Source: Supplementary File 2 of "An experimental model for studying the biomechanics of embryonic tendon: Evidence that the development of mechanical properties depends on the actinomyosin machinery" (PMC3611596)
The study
The authors grow tendon-like constructs from day-13 embryonic chick metatarsal tendon cells seeded in fibrin gels between two fixed pins, and test what the actin cytoskeleton and non-muscle myosin II do in their formation and mechanics.

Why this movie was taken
It is one of three live-cell phase contrast movies of the construct edge, six days into the culture series ("T6"), each with a different treatment: 0.1% DMSO (control), 25 µM blebbistatin (non-muscle myosin II inhibitor) or 10 µM cytochalasin (disassembles actin). The file carries no treatment label; file order suggests an inhibitor, probably blebbistatin, but cytochalasin is possible. Single panel, 20x objective, no fluorescent marker. The coloured dots or lines (cyan, green, blue, red) are tracking overlays on individual cells, added afterwards. The paper states one image every 5 min for 12 h; this file has only 69 frames, so its exact time span is uncertain. No clock or scale bar is printed.

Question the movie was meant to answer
Under this treatment, do the gel edge and the tracked cells move over time, and if so, in which direction and how do the cells move relative to each other?

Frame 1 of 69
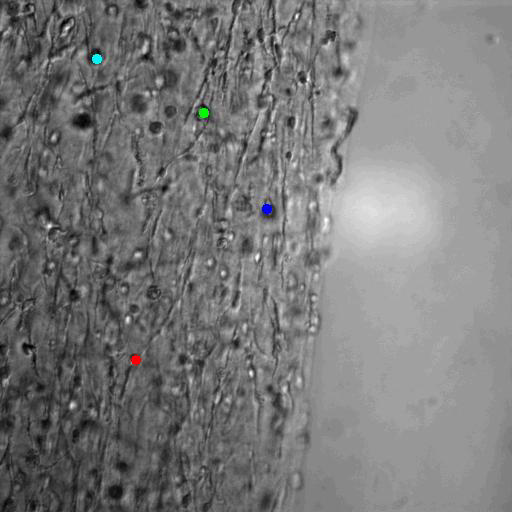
Embryonic chick tendon fibroblasts have colonised a fibrin gel that is held between two fixed pins, and they are turning it into a tendon-like cord. In such constructs, cells grip the matrix through adhesions linked to actin, and non-muscle myosin II pulls on that actin. Because the pins block shortening along the cord, the gel mostly narrows sideways, while tension along its length aligns the cells and the collagen they deposit. The experiment asks what happens when this motor system is disabled: blebbistatin would stop myosin pulling but leave actin in place, whereas cytochalasin would remove the filaments themselves.

By this stage the tissue is already organised. Many cells are long, thin spindles with fine processes running roughly parallel to the gel margin, probably the tension axis, though a few run obliquely or bend. Rounded, dark or refractile bodies lie among them; these may be rounded or dying cells, or cells seen out of focus in a thick gel. The spindles do not tell us which drug is present, because their alignment could predate it and the matrix around them may hold their shape. The margin is fairly straight, with one kinked, cell-like strand along it. Four marked cells at different distances from the margin will show whether the tissue moves as one sheet or deforms internally.

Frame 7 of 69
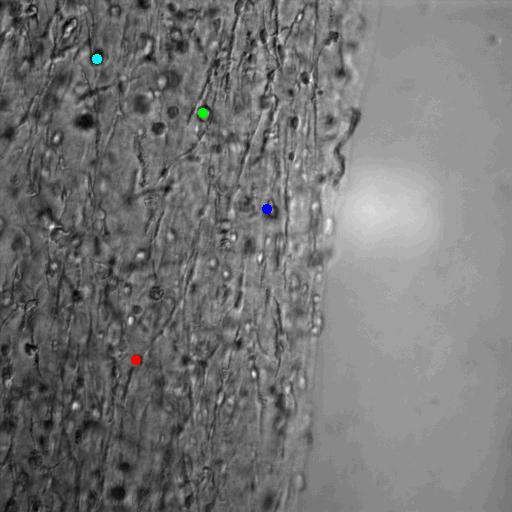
The tendon cells and their matrix hold their arrangement over these few frames, with no sign of the margin pulling inward. Spindles, rounded bodies and the kinked marginal strand all shift by the same small amount toward the medium side, keeping their spacing, which fits a passive, coherent displacement better than cell migration or a spreading gel. A speck in the medium shifts similarly, so most of this is probably stage drift rather than relaxation of the tissue. The four tracking marks barely move while the cells beneath them shift, so they cannot yet be read as evidence that those cells are stationary.

The long processes neither retract nor bend noticeably, and no further rounding is obvious. Cell shape and attachment therefore persist over this interval. That is compatible with myosin inhibition that leaves actin standing, but too short and too static to separate blebbistatin from cytochalasin, or even from slow normal contraction.

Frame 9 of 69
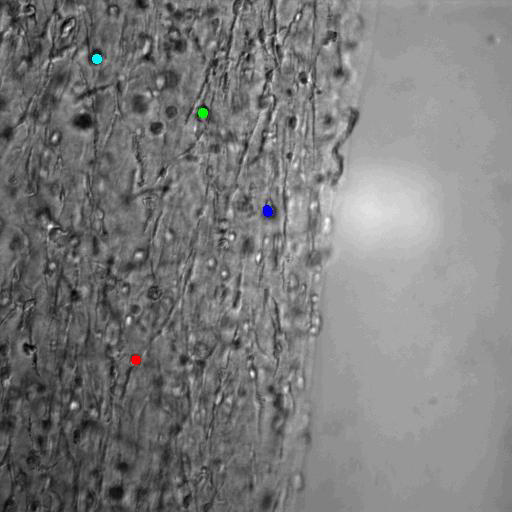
The construct still shows no contraction of its own over these two intervals. Spindles, rounded bodies, the kinked marginal strand and the margin all step back slightly toward the tissue interior, by about the same amount whether deep in the gel or at its edge, and specks in the medium move with them. This reverses the earlier shift, which strengthens the case for stage movement. A cord narrowing under myosin pull should instead bring its margin closer to the interior cells, and that spacing does not visibly change.

The marked cell nearest the margin is the only one whose mark moves, slightly along the cord and toward the medium. Its dark body does not clearly migrate relative to neighbouring spindles, so this is probably a tracking adjustment. The fine processes stay extended without visible retraction. Weak or absent myosin pulling would fit, but so would normal contraction too slow to resolve over this time.

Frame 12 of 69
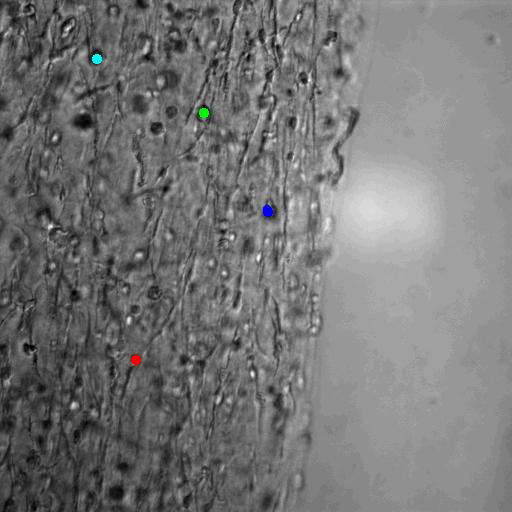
The construct is mechanically quiet over these three intervals. The gel margin, the kinked strand on it and the spindles behind it end where they began, after a slight shared jitter that reverses and so is not tissue movement. Because start and end positions nearly coincide, this is a cleaner comparison than the earlier drifting frames: the margin gains no ground toward the interior cells, and it does not spring outward as it might if stored tension were being released quickly.

The long processes stay extended and the strand keeps its bends, so cells neither visibly shorten nor straighten the edge. Three marks hold their places, and the one on the mid-depth cell moves by a barely detectable amount, too little to call migration. Adhesion to the surrounding matrix probably holds the cells in place even if myosin pulling is weak, but this stillness cannot yet distinguish blebbistatin from cytochalasin or from slow normal contraction.

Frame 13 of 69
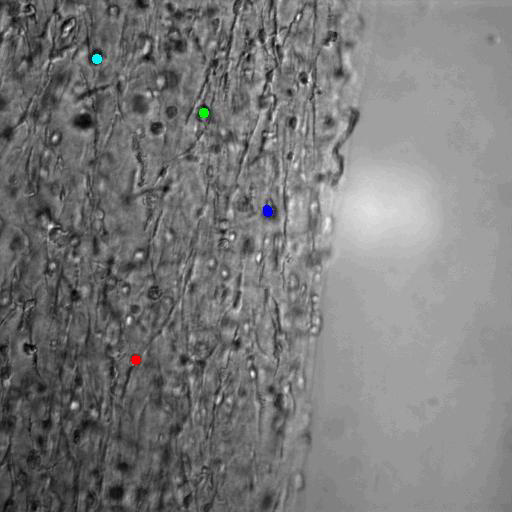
The construct does not visibly change over this single interval. The outermost rounded bodies, the kinked strand and the spindles behind them keep their positions and spacing, and all four marked cells stay put. The only differences lie in the cell-free medium, where brightness varies slightly without any tissue moving.

The edge cells neither bleb, round up nor pull away from the gel, so their attachments probably still hold. A faint, cell-poor band runs just outside them along the lower margin, possibly a thin rim of fibrin or matrix, though a phase halo could look similar. Its width stays the same, so the cells are not visibly drawing the rim inward or spreading into it. One interval is too short to reveal slow contraction, so this stillness adds little to the question of which drug is present.

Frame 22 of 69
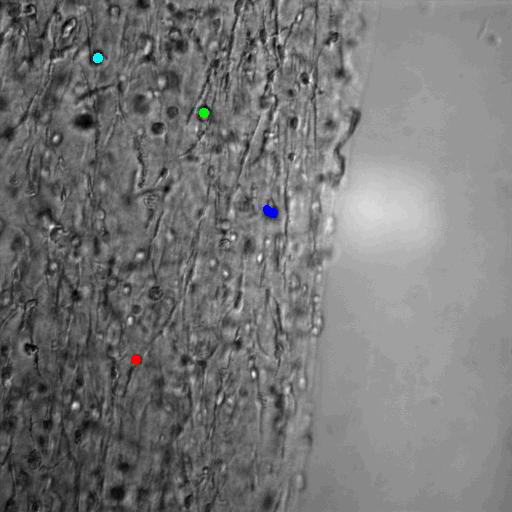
The tendon cells nearest the margin have begun to spread apart from those deeper in the cord, though only just. All cells share a slight displacement that a speck in the medium also shows, so that part is stage drift. Beyond it, cells at the edge have moved outward since the start by roughly a twentieth of a rounded cell's width, those at mid depth by less, and the deepest hardly at all. Such a depth-graded shift is what a slow sideways relaxation would produce if cell pull were weak, and it is the opposite of a cord narrowing under myosin.

The mark nearest the margin steps onto the dark body beside it early on, then holds, so its short track exaggerates how far that cell moved. The faint, cell-poor rim outside the upper cells looks sharper but does not jump outward; its visibility changes with the lighting. Deeper in, the fine link between the process below the mid-depth marked cell and a neighbouring cell fades, which may be a process thinning or withdrawing, or leaving focus. Spindles otherwise keep their shape, so either inhibitor remains possible.

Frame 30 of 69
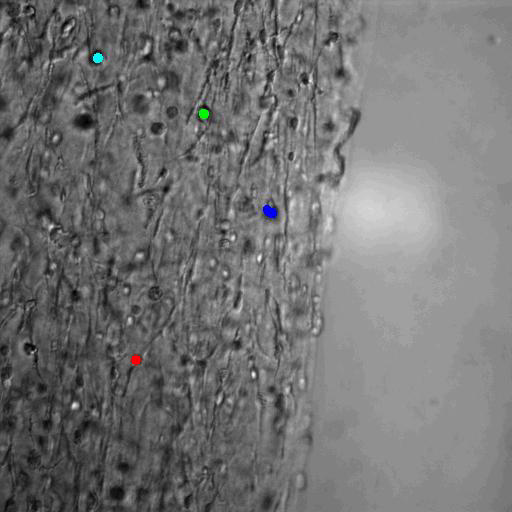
The tendon cells continue a very slow outward spread at the edge, with no contraction. Over these eight intervals the margin cells gain only a trace on the deep ones, but they gain it in the same direction as before, so the small separation accumulates and does not reverse as stage jitter would. The kinked marginal strand keeps every bend as it is carried along, and the row of rounded bodies below it stays in register with it.

The faint upper rim is harder to make out, yet it lies no closer to the cells than before and has crept outward with them since the start. It therefore behaves like a thin layer attached to the tissue, probably residual fibrin or new matrix, whose visibility changes with lighting.

The four marked cells hold their spacing at this resolution; the small adjustments of two marks are too slight to show migration. Below the mid-depth marked cell, the faint far end of the fine process becomes slightly easier to see, which could be slow growth or refocusing. Gradual relaxation with no narrowing suits weak actomyosin pull, but it cannot say which drug caused it.

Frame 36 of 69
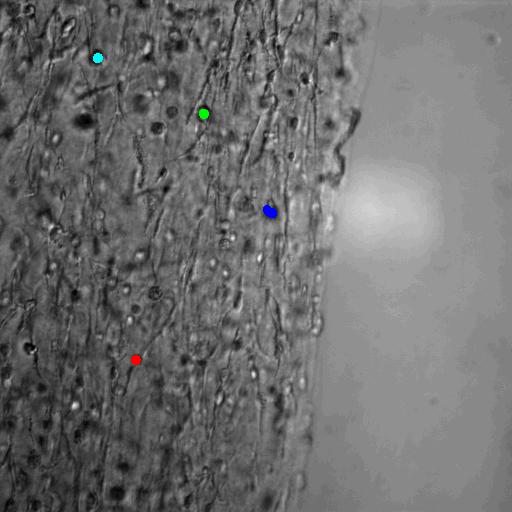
The construct's margin keeps creeping outward, and the thin, cell-poor layer outside it moves with the cells without separating from them. Along the upper margin the layer's boundary suddenly looks sharper in this frame, but it lies where it lay one frame earlier, to within a small fraction of a cell. The sharpening comes as the medium darkens, so it is a change in contrast and not a sudden swelling of matrix.

Beneath it, the cells nearest the margin have again moved outward a little more than the deep ones. Since the start the edge has advanced by less than a tenth of a rounded cell's width, with mid-depth cells in between and the deepest almost fixed. A speck in the medium follows the deep cells, so stage drift cannot explain that gradient. The tissue is probably relaxing sideways, stretching most where it is free at the edge, as would be expected if cells no longer held it in. The kinked strand keeps its shape while it is carried, and the marked cells do not migrate past their neighbours. Spindles keep their long processes, which does not separate the two inhibitors.

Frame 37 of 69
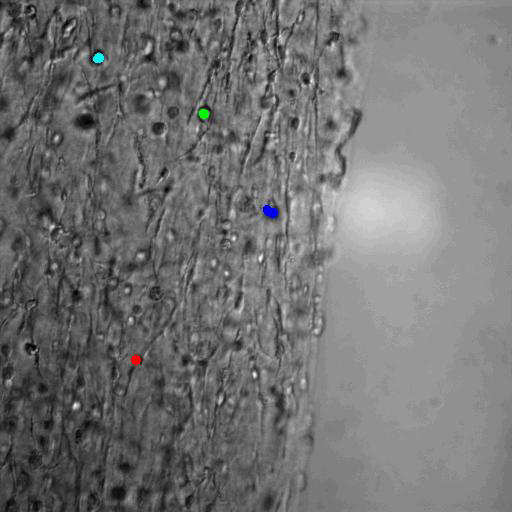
The construct's cells and matrix stay mechanically quiet relative to one another over this single interval. Spindles, rounded bodies, the four marked cells and a speck in the medium all step slightly toward the medium together, so this is stage movement. The small advance of the mark nearest the margin is no larger than that step and does not show independent migration. The kinked marginal strand keeps its bends, and no process visibly retracts.

The thin upper rim, so distinct one frame ago, is now fainter, yet its distance from the outermost cells is unchanged. The layer is therefore still there and still attached; only its contrast has dropped as the medium brightens. Matrix being drawn in by cells would have carried its boundary toward them, and that does not happen. The slow outward creep of the edge is far too small to see in one interval, and the treatment stays unresolved.

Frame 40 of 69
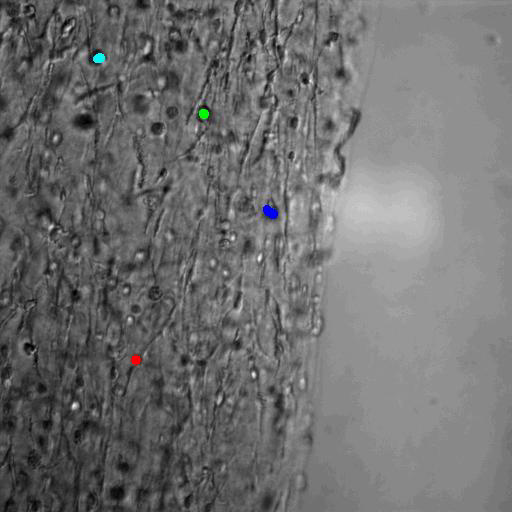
The construct's cells keep their arrangement over these three intervals, with no resolvable contraction or relaxation. Spindles, rounded bodies and specks in the medium share a small inward step that undoes the previous one, so it is stage jitter. The marks hold almost still, the kinked strand keeps its bends, and processes stay extended without visible retraction.

The faint boundary outside the upper cells becomes sharp again in the last interval, as the bright patch in the medium dims and changes shape, but it does not move farther from the cells. Its repeated return in the same place shows a real structure, probably a thin, cell-poor fibrin or matrix layer whose visibility depends on lighting, and not a spreading cell sheet. The edge also does not slip back: margin cells keep the slight outward lead over deep cells that they have gained since the start. The deposited matrix and the cells' attachments could keep this relaxation slow even with little myosin pulling, which fits an inhibitor but does not identify it.

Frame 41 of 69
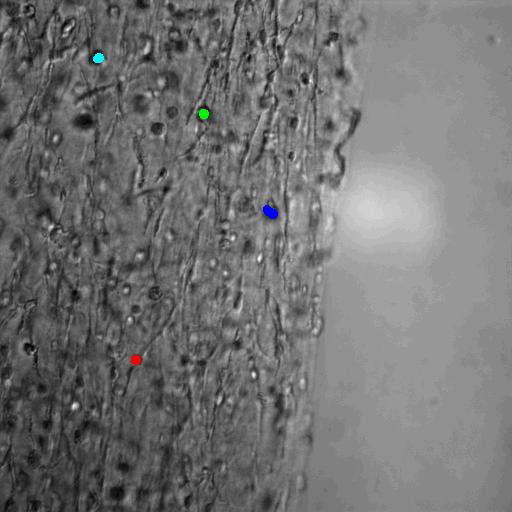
The construct's cells and matrix do not measurably move over this single interval. The spindles, the kinked marginal strand and the rounded bodies below it keep their shapes and spacing, and the four marked cells stay in place, so the cells neither draw the edge inward nor visibly let it spread.

Only the faint boundary outside the upper cells looks different. It loses its sharpness just as the bright patch in the medium changes shape and intensity, but it does not come closer to the cells. A cell-poor matrix layer whose visibility depends on illumination explains this, and such single-frame changes say nothing about contraction. The slower outward creep of the margin cannot be seen over one interval. The quiet, still-elongated cells remain compatible with either inhibitor.

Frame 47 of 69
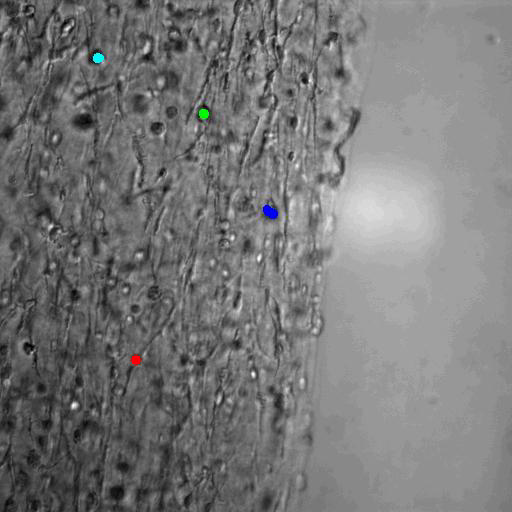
The tendon cells hold the cord's alignment over these six intervals while its edge continues to give way very slowly. The step within this interval is tiny, but margin cells now lie outward of their starting places by about a tenth of a rounded cell's width, and deep cells by far less. The displacement falls off steadily with depth, so the outer tissue is being stretched sideways and is not sliding as a block. With the cells slowly losing ground at the edge, an inward pull strong enough to narrow the cord is absent.

The kinked marginal strand is carried along with every bend intact, the spindles behind it keep their length, and all four marked cells stay with their neighbours. The faint outer boundary beside the upper cells is easier to see again and has crept outward with the tissue since the start, without any sudden step. Crosslinked matrix and persistent adhesions probably slow the relaxation. This fits reduced actomyosin tension, whichever inhibitor caused it.

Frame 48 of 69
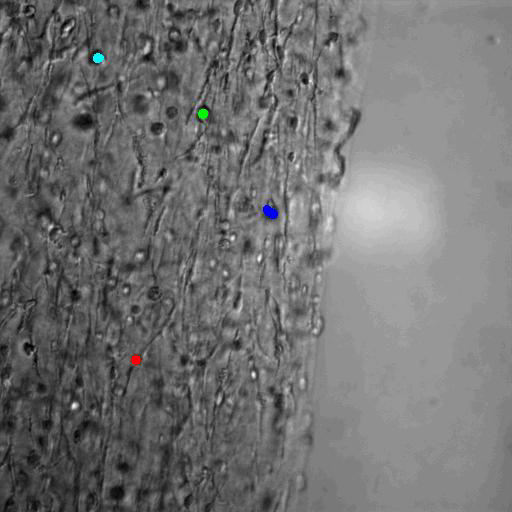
The tendon cells and their matrix do not measurably move over this single interval. The kinked marginal strand, the rounded bodies below it and the spindles behind keep their shapes and spacing, and no process retracts. The four marked cells also hold their positions. The mid-depth mark shifts barely at all, no more than its usual tracking jitter.

The faint boundary outside the upper cells is less distinct as the medium darkens and its bright patch changes shape, but it keeps its distance from the cells. A thin fibrin or matrix edge is losing contrast here; it is not being drawn in by the cells.

The edge cells therefore show neither a pull nor a sudden release. Their adhesions and the deposited matrix can probably hold this shape without much myosin activity, but one quiet interval does not help separate blebbistatin from cytochalasin.

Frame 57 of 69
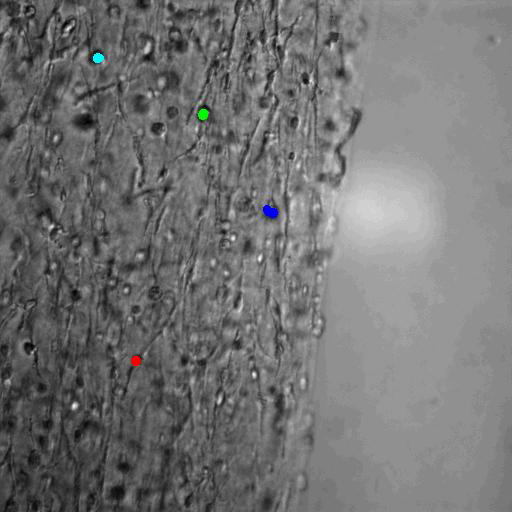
One part of the interior changes shape while the cord's edge goes on relaxing. Below the mid-depth marked cell, a dark body tucked under the fine process loses almost half its contrast over these nine intervals, while the cell next to it keeps its own. The process now runs straighter and its thin far end is clearer, pointing toward that neighbour. Refocusing of the whole tissue would have altered the neighbour too, so this is probably a local event: a cell spreading, moving to another depth or extending its process. Protrusion would require some working actin, which would suit blebbistatin better than cytochalasin, but passive movement in depth could look the same.

At the margin, the outermost cells have gained a little more outward distance on the deep ones, in the same direction as before. The kinked strand keeps its bends as it is carried along, and the four marked cells stay with their surroundings, so the tissue deforms gradually without cells migrating past one another. No inward pull reaches the edge, which fits weak actomyosin force.

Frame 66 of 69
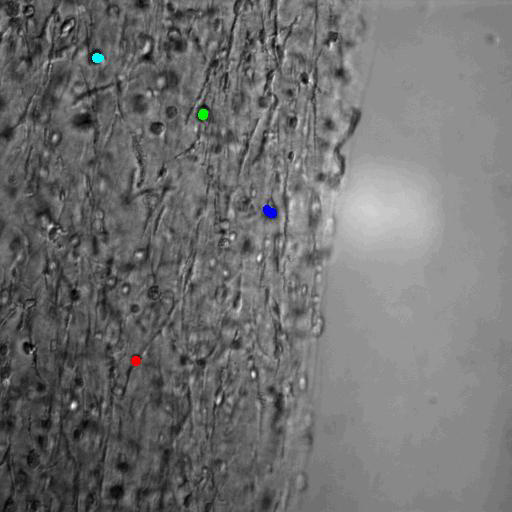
The cord's edge has now plainly relaxed outward compared with the start, although no single stretch looks dramatic. Over these nine intervals the cells, the marginal strand and a speck in the medium all shift slightly inward together, which is stage drift, but the margin shifts inward less than the speck and the deep cells do. Once that shared drift is set aside, edge cells keep moving away from the interior. The mark nearest the margin and the deepest upper mark change by no more than the drift, so they do not show cells migrating past neighbours.

Below the mid-depth marked cell, the dark body under the fine process stays pale and the process stays straight, so the change seen there was lasting and not a flicker. The faint outer boundary is clearer again and has crept outward with the cells.

Nothing opposes this slow spread with an inward pull. Inhibited actomyosin, with crosslinked matrix and adhesions slowing the relaxation, explains it better than stiff but contracting tissue would, because contraction should move the edge the other way. Either drug could do this.

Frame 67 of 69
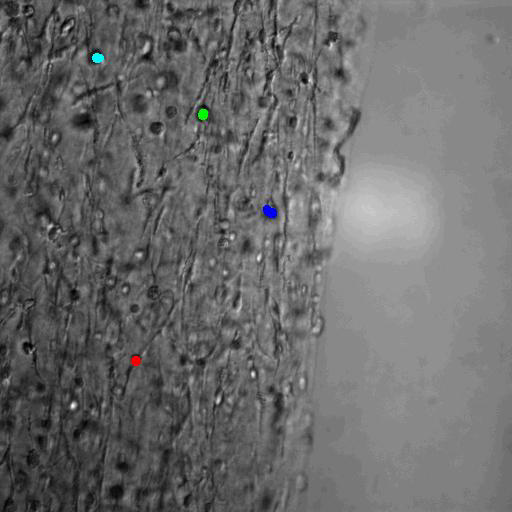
The tendon cells and their matrix do not measurably move over this single interval. The spindles, rounded bodies and all four marked cells keep their positions and spacing, apart from a barely detectable inward step that a speck in the medium shares, so it is stage drift and not contraction. The faint outer boundary beside the upper cells keeps its distance and is a little less distinct as the medium darkens.

The kinked marginal strand still has the bends it had in the first frame. A strand under strong tension along the cord should be straighter, so this one may be slack or only loosely attached, but it cannot show that a drug slackened it during the recording. It is being carried outward with the edge without unfolding, which suggests that the edge tissue is easing sideways more than it is being pulled lengthwise.

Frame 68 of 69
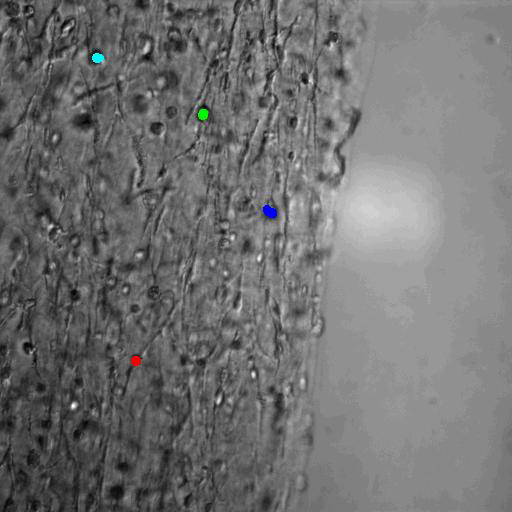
The tendon cells and their matrix again keep the cord's edge and internal spacing over this single interval. The spindles, rounded bodies and marginal strand stay in register apart from a barely detectable shared shift, and none of the four marked cells moves relative to its neighbours. The faint boundary beside the upper cells becomes sharper as the medium brightens, without a step that stands out from its usual scatter.

The informative change is the one that has built up across the recording. Margin cells lie outward of where they began by up to a fifth of a rounded cell's width, while deep cells have hardly moved, and no inward pull has accumulated at any depth. Weak actomyosin force would explain that, with adhesions and matrix probably slowing the relaxation. Blebbistatin and cytochalasin should both do this, so the direction of movement does not choose between them.

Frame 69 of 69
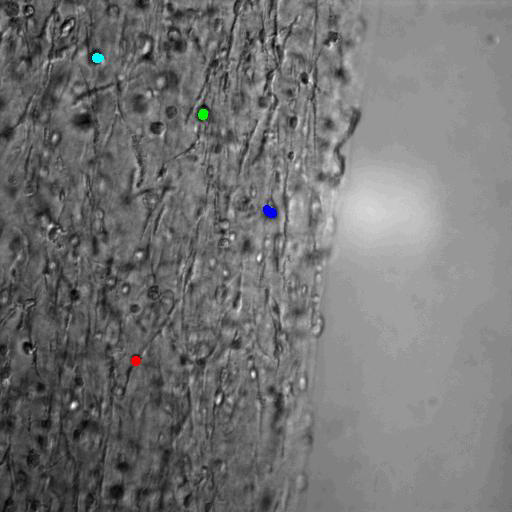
The tendon cells and their matrix end the recording without measurable movement over this last interval. The spindles, marginal strand and all four marked cells keep their positions and spacing, while the faint boundary outside the upper cells becomes less distinct but stays in place.

To the movie's question, then, the answer is that the edge moves slowly outward, by about a fifth of a rounded cell's width in all, and the tissue around the marked cells follows by an amount that falls with depth: most around the cell nearest the margin, least around the deepest. They spread apart slightly and do not migrate past one another. A few dark bodies close to the edge also shift along the cord by about a third of a rounded cell's width, in opposite directions, so some cells probably change shape or creep locally.

The paper's first movie shows what active cells do: there the margin retreats strongly inward, so that one is probably the control, and this construct is probably inhibited. The third movie relaxes much like this one, so the frames do not reveal which drug is present. In anchored collagen gels, cytochalasin D likewise relaxes the matrix slightly without returning it to its starting size (PMC6650198).

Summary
Embryonic tendon cells grip fibrin and newly deposited matrix through adhesions linked to actin. Non-muscle myosin II normally pulls on this network, and because the pins fix the cord's length, that pull narrows it sideways and keeps it under tension along its axis. Over 69 frames (about 5.7 h at 5 min per frame, up to 12 h if the file was thinned), the cord never narrowed. Spindles stayed long and roughly parallel to the edge, and the marginal strand kept its bends.

The cord did not stay still, however. It relaxed sideways at a steady rate from beginning to end. Cells at the margin moved outward by about a fifth of a rounded cell's width, with smaller shifts deeper in and almost none in the deepest tissue. The thin layer outside the cells crept outward too. This is too slow to see between neighbouring frames, where stage jitter dominates. Weak or lost actomyosin pull is the likely cause, with adhesions and matrix probably keeping the relaxation small. In anchored collagen gels, cytochalasin D also relaxes the matrix only slightly (PMC6650198).

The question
The edge moves outward, and the tissue around the marked cells moves the same way by an amount that falls with depth, so the cells separate slightly without migrating past one another. The deep cells and a speck in the medium hold nearly fixed relative to each other, and the stretch runs across the cord and hardly along it, so neither stage drift nor a change of magnification explains it, though tilt could contribute. In the paper's first movie the margin instead retreats inward by about a tenth of the field's width, so that is probably the control and this construct is probably inhibited. The third movie relaxes outward by a similar small amount and also keeps its spindles. Blebbistatin and cytochalasin therefore cannot be told apart here.

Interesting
First, the outer third or so of the visible tissue stretches about twice as much, for its width, as the deeper part (roughly 0.9% against 0.5%). The outer matrix may be softer or less anchored, so it gives more when cell pull falls. Confidence is moderate for the gradient and low for the cause. Tracking embedded beads at several depths, before and after inhibitor and washout, would test this.

Second, a thin, cell-poor boundary lies outside the cells. Its visibility flickers with the lighting, but its position only creeps outward, by about a quarter of a rounded cell's width. It may be residual fibrin or new matrix that cells have not colonised. I am fairly confident that the structure exists, but not of its composition. Labelled fibrinogen, collagen staining and z-stacks would show what it is.

Third, between about frames 51 and 59 a dark body under the process below the mid-depth marked cell lost nearly half its contrast and stayed pale, while its neighbour did not change, and the process straightened. A cell may have spread, moved in depth or extended its process. If it protruded, some actin was working, which would favour blebbistatin. Confidence is low. Live actin imaging with z-stacks under each drug would decide.

